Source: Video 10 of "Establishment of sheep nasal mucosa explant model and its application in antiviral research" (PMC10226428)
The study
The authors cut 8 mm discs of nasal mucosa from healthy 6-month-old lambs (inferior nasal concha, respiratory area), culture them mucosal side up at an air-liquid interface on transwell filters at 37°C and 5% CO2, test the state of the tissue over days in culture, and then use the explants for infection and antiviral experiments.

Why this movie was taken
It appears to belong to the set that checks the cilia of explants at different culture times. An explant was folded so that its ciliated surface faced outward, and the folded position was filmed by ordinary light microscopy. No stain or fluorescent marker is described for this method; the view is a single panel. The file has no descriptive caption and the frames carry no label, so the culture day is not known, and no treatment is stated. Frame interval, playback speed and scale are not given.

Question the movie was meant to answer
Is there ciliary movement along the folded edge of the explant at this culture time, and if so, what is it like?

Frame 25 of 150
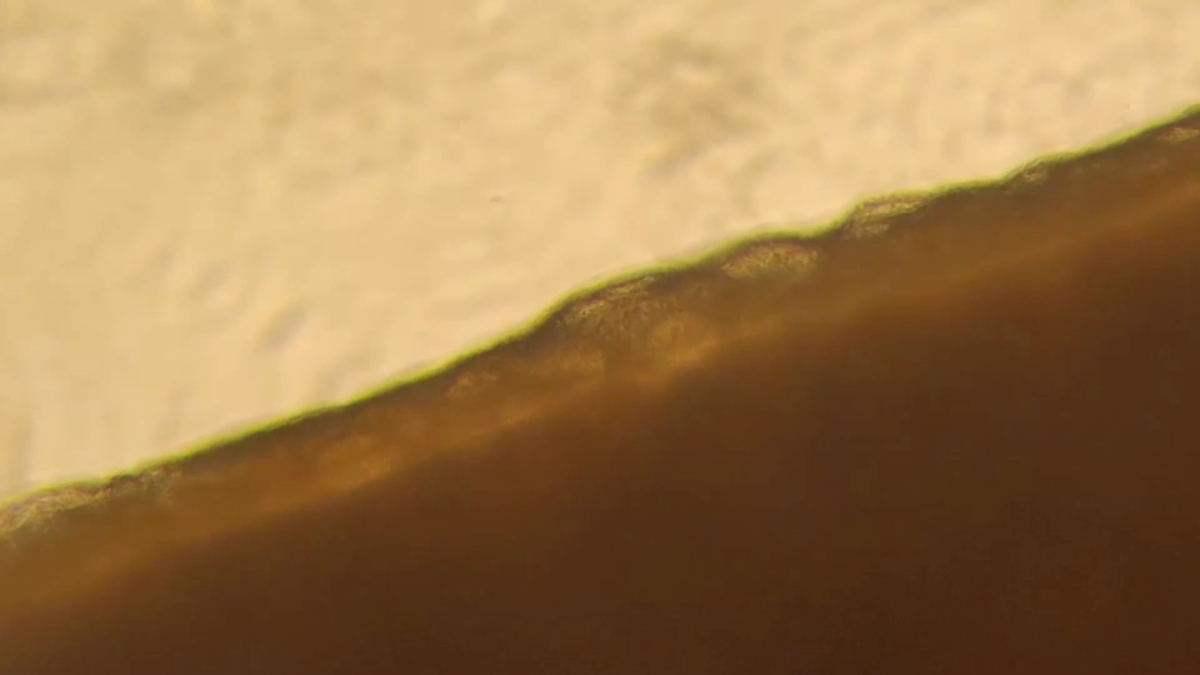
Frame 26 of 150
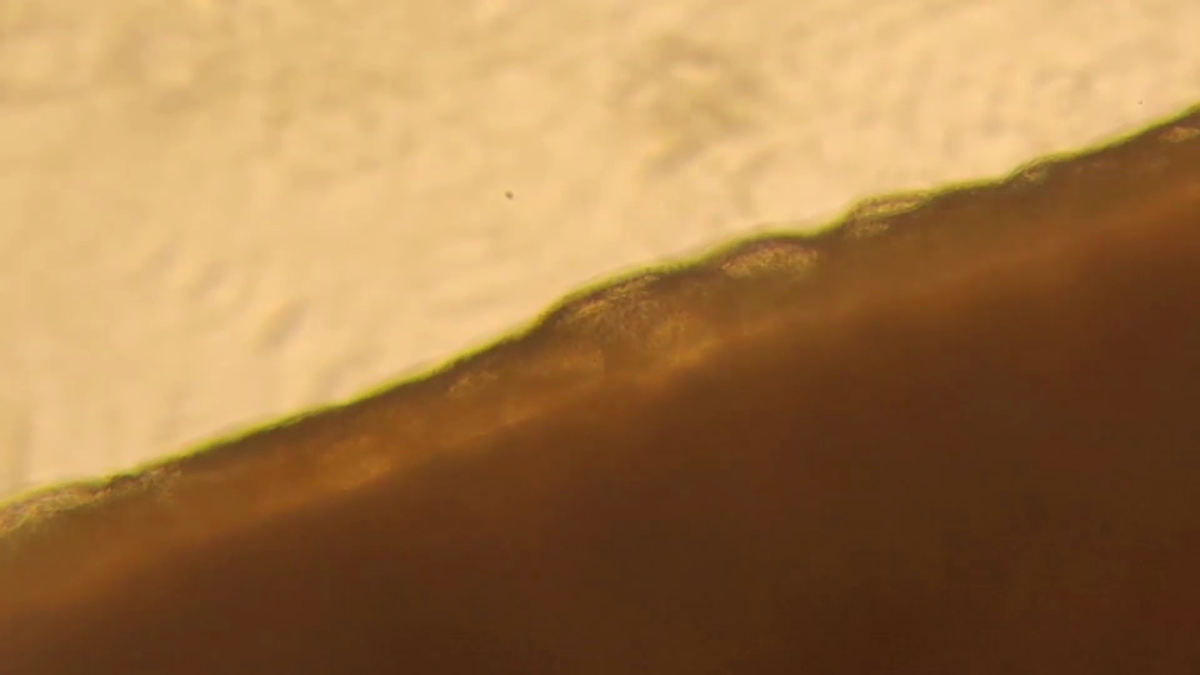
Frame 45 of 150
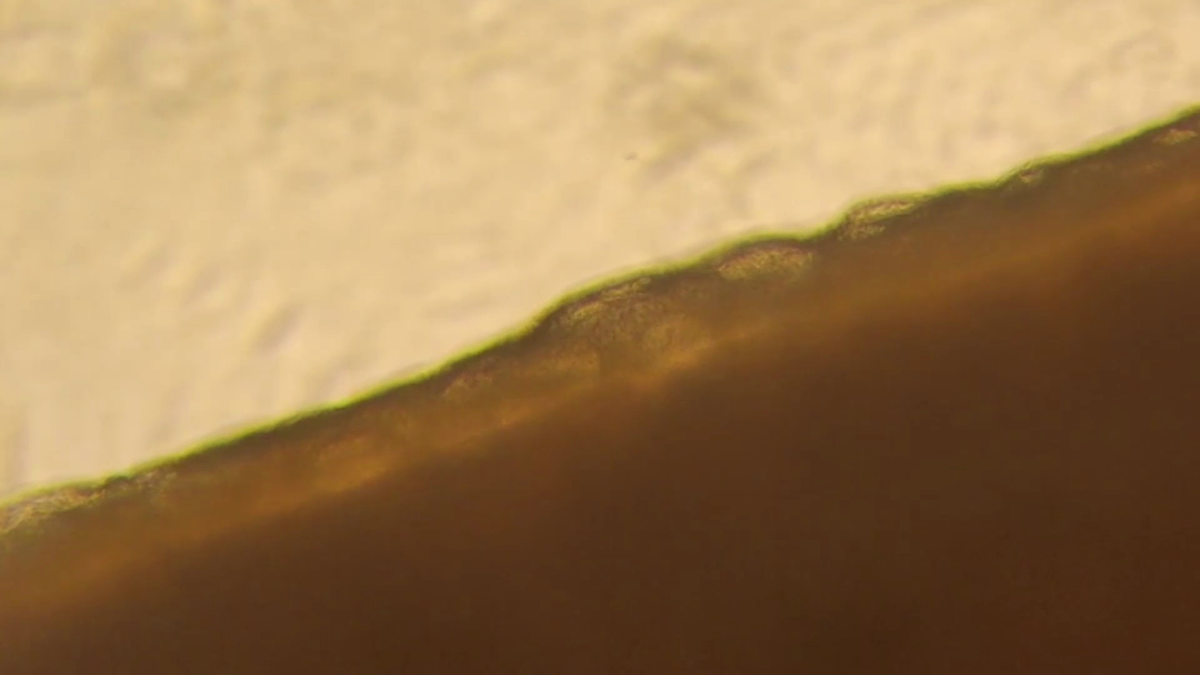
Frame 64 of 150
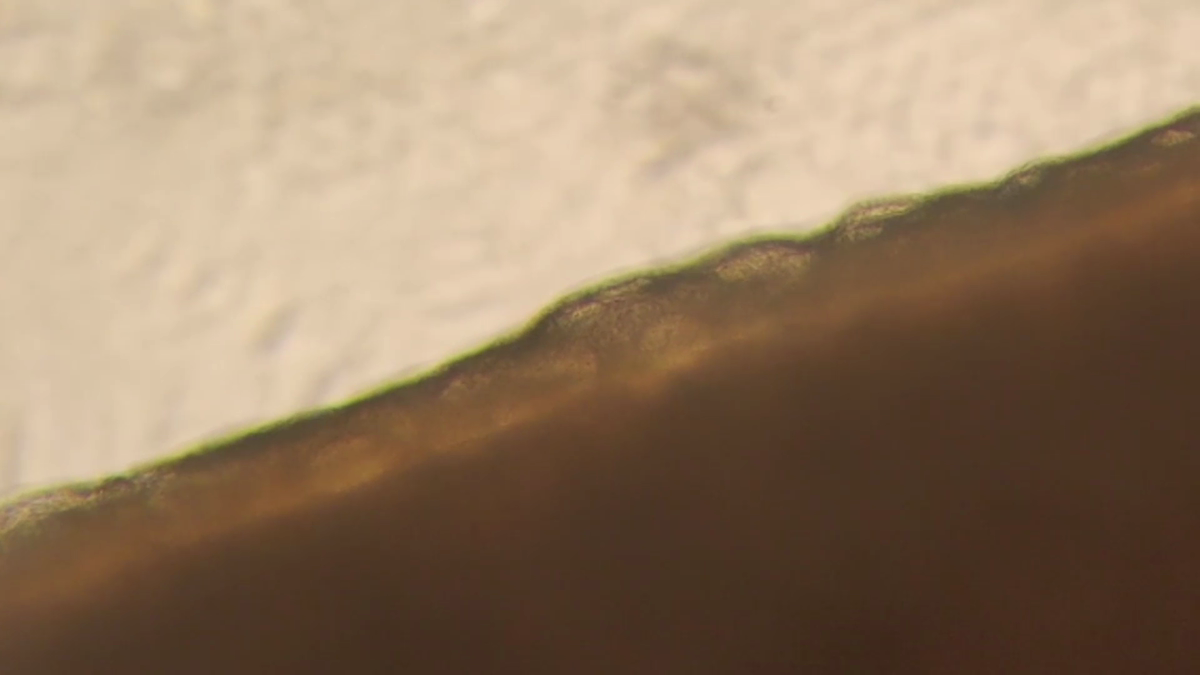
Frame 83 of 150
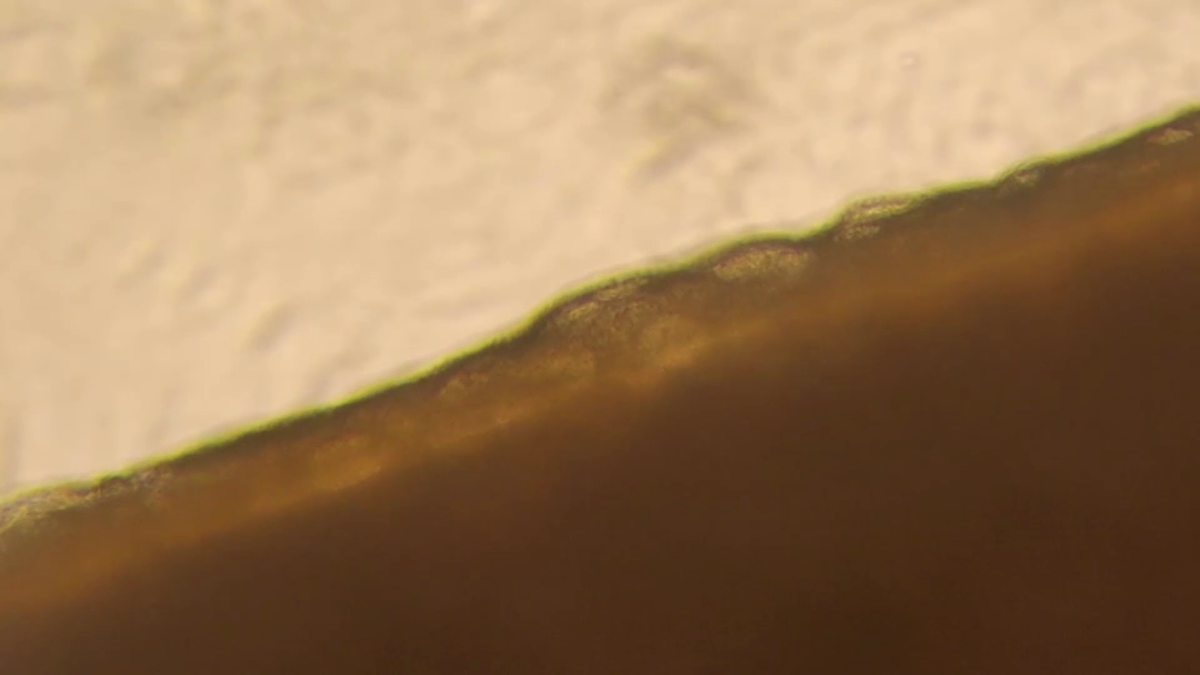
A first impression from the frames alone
Fluid beside stationary tissue flows at least as fast as fluid farther out. Seen (notes): one near-border particle covers about 1.5 times the distance of the outer speck in the same frames (about 21-49). A later one keeps pace with two particles farther out (126-145). The tissue does not move. Known: drift past a passive wall is slowest at the wall, whereas ciliated surfaces push fluid from the wall. Inference: cilia are the likely motor even though no stroke is resolved. Caveats: only two near-border particles were followed well, their depth is unknown, and particles on the free liquid surface could be moved by an evaporative or surface-tension current instead.

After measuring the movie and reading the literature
Fluid hugging nasal tissue flows without wall slowdown
Two specks drifting right beside a folded piece of sheep nasal lining moved about as fast as, or faster than, specks farther out, which fits ordinary beating cilia pushing the liquid, though no dead-tissue control was filmed.

The deciding control, the same view beside a killed or cilia-blocked explant with beads at known depth, is not in this set. What follows shows a flow pattern, not its cause.

Beside a passive wall, drifting liquid should slow to a stop; beside a beating ciliated wall it need not. The first reader saw specks near this folded sheep nasal explant keep pace with, or outrun, specks farther out.

The observation holds for 2 of 2 near-border specks that could be followed well. The camera drifts, so I registered each frame to the tissue and tracked specks in strips along the border. In frames 25-47 a speck 11-28 px from the edge covers 229 px; an outer speck, 111-123 px out, covers 151 px. In frames 134-147 a speck 4-7 px from the edge covers 110 px; specks 84-91 and 117-120 px out cover 99 and 110 px. So one was faster and one equal.

The ratio of 1.5 needs narrowing. At frames 36-39 the outer speck and a blurred ring step back by 39 and 36 px while the near-border speck goes on by 31 px. Before this the ratio is 1.24, after it 0.86. What survives is a lack of slowing, not a faster border. The back-step is not a camera jump and suggests some sloshing outside, but it is one event and the near-border speck is faint then.

The border flickers. With shift and brightness regressed out, flicker lies in a thin line along the epithelium, 1.9 times that of interior tissue at low contrast but 1.3 times at the highest. Undersampled beating would do this; compression and leftover registration error could contribute. No beat frequency stands out.

Among four other movies, Video 9 shows equal speeds near and far (about 24 and 25 px/frame, by eye), although another object nearer the border runs at about 20. Video 1 agrees weakly, Videos 11 and 5 do not allow the comparison. Border flicker peaks at the edge in all four.

Against ciliary drive: few specks, unknown depth, and little fall in speed out to 120 px, which a whole-dish current could explain.

The paper reports fast cilia up to day 11 and shows stills in Figure 1B, with no flow measurement found. The physics is known: beads beside human nasal cilia are fastest nearest the edge (PMC5510807). I put ciliary drive at about 75%: an ordinary sign that this explant is probably pumping.

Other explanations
(1) Whole-dish current (thermal, evaporative, surface-tension or tilt) carrying specks that lie well above the tissue, so that the border is not their wall. For: the shared back-step of outer speck and ring at frames 36-39 suggests some bulk sloshing; little decline of speed with distance; unknown depth. Against: near-border specks follow the border in fair focus, speck 1 did not visibly back-step, the border flickers. About 20% as the main motor; likely as an addition.
(2) Camera or stage drift. Rejected: drift is about 20 px in 109 frames and removed; specks move over 150 px in 22 frames.
(3) Repeated or reordered frames cause the back-step. Under 10%: speck 1 moves on meanwhile, although it is faint then; no copied block found in frames 26-50.
(4) Edge flicker is registration error or video compression. Regression and contrast matching reduce this but do not exclude it; about 20%. The speck result does not depend on it.
(5) Self-propelled particles: about 2%; specks share direction and similar speed.

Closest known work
PMC5510807 (opened, passages), nearest: human nasal brushings in water, beads tracked beside ciliated edges in side view, 195 beads from 0.3 to 70.9 um; the fastest beads are closest to the edge and the profile is essentially parabolic. Same: nasal cilia, side view, near-edge fluid not slowed. Differs: human brushings, high-speed calibrated camera, added beads; here a sheep explant, stray debris, no scale, 2 near-border specks and a flatter profile. Left as new: only the setting (sheep explant), not the phenomenon.
PMC8827335 (opened, passages): excised sheep trachea, median transport 52 um/s, beat 13.7 Hz, with no distance profile in the passages read.
PMC5510810 (abstract only): companion model with cilia as a moving wall.
PMC4518617 (abstract only): micro-bead tracking by nasal cilia.

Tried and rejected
Whole-frame phase correlation gave near-zero shift, contradicted by visible drift, and was replaced by template matching. The first automatic track of speck 1 latched on to edge flicker (6.2 px/frame, distance about 0) and was discarded for tracking in border-straightened strips. A search for repeated frames in 26-50 found no copied block. The ring's fitted speed over frames 25-40 (3.6 px/frame) is not used as a steady speed because it includes the back-step. One batch on other movies returned no output and was rerun. No beat frequency is given: frame rate unknown and no clear single peak. Automatic speed estimates failed in Video 11 and in the near band of Video 5.

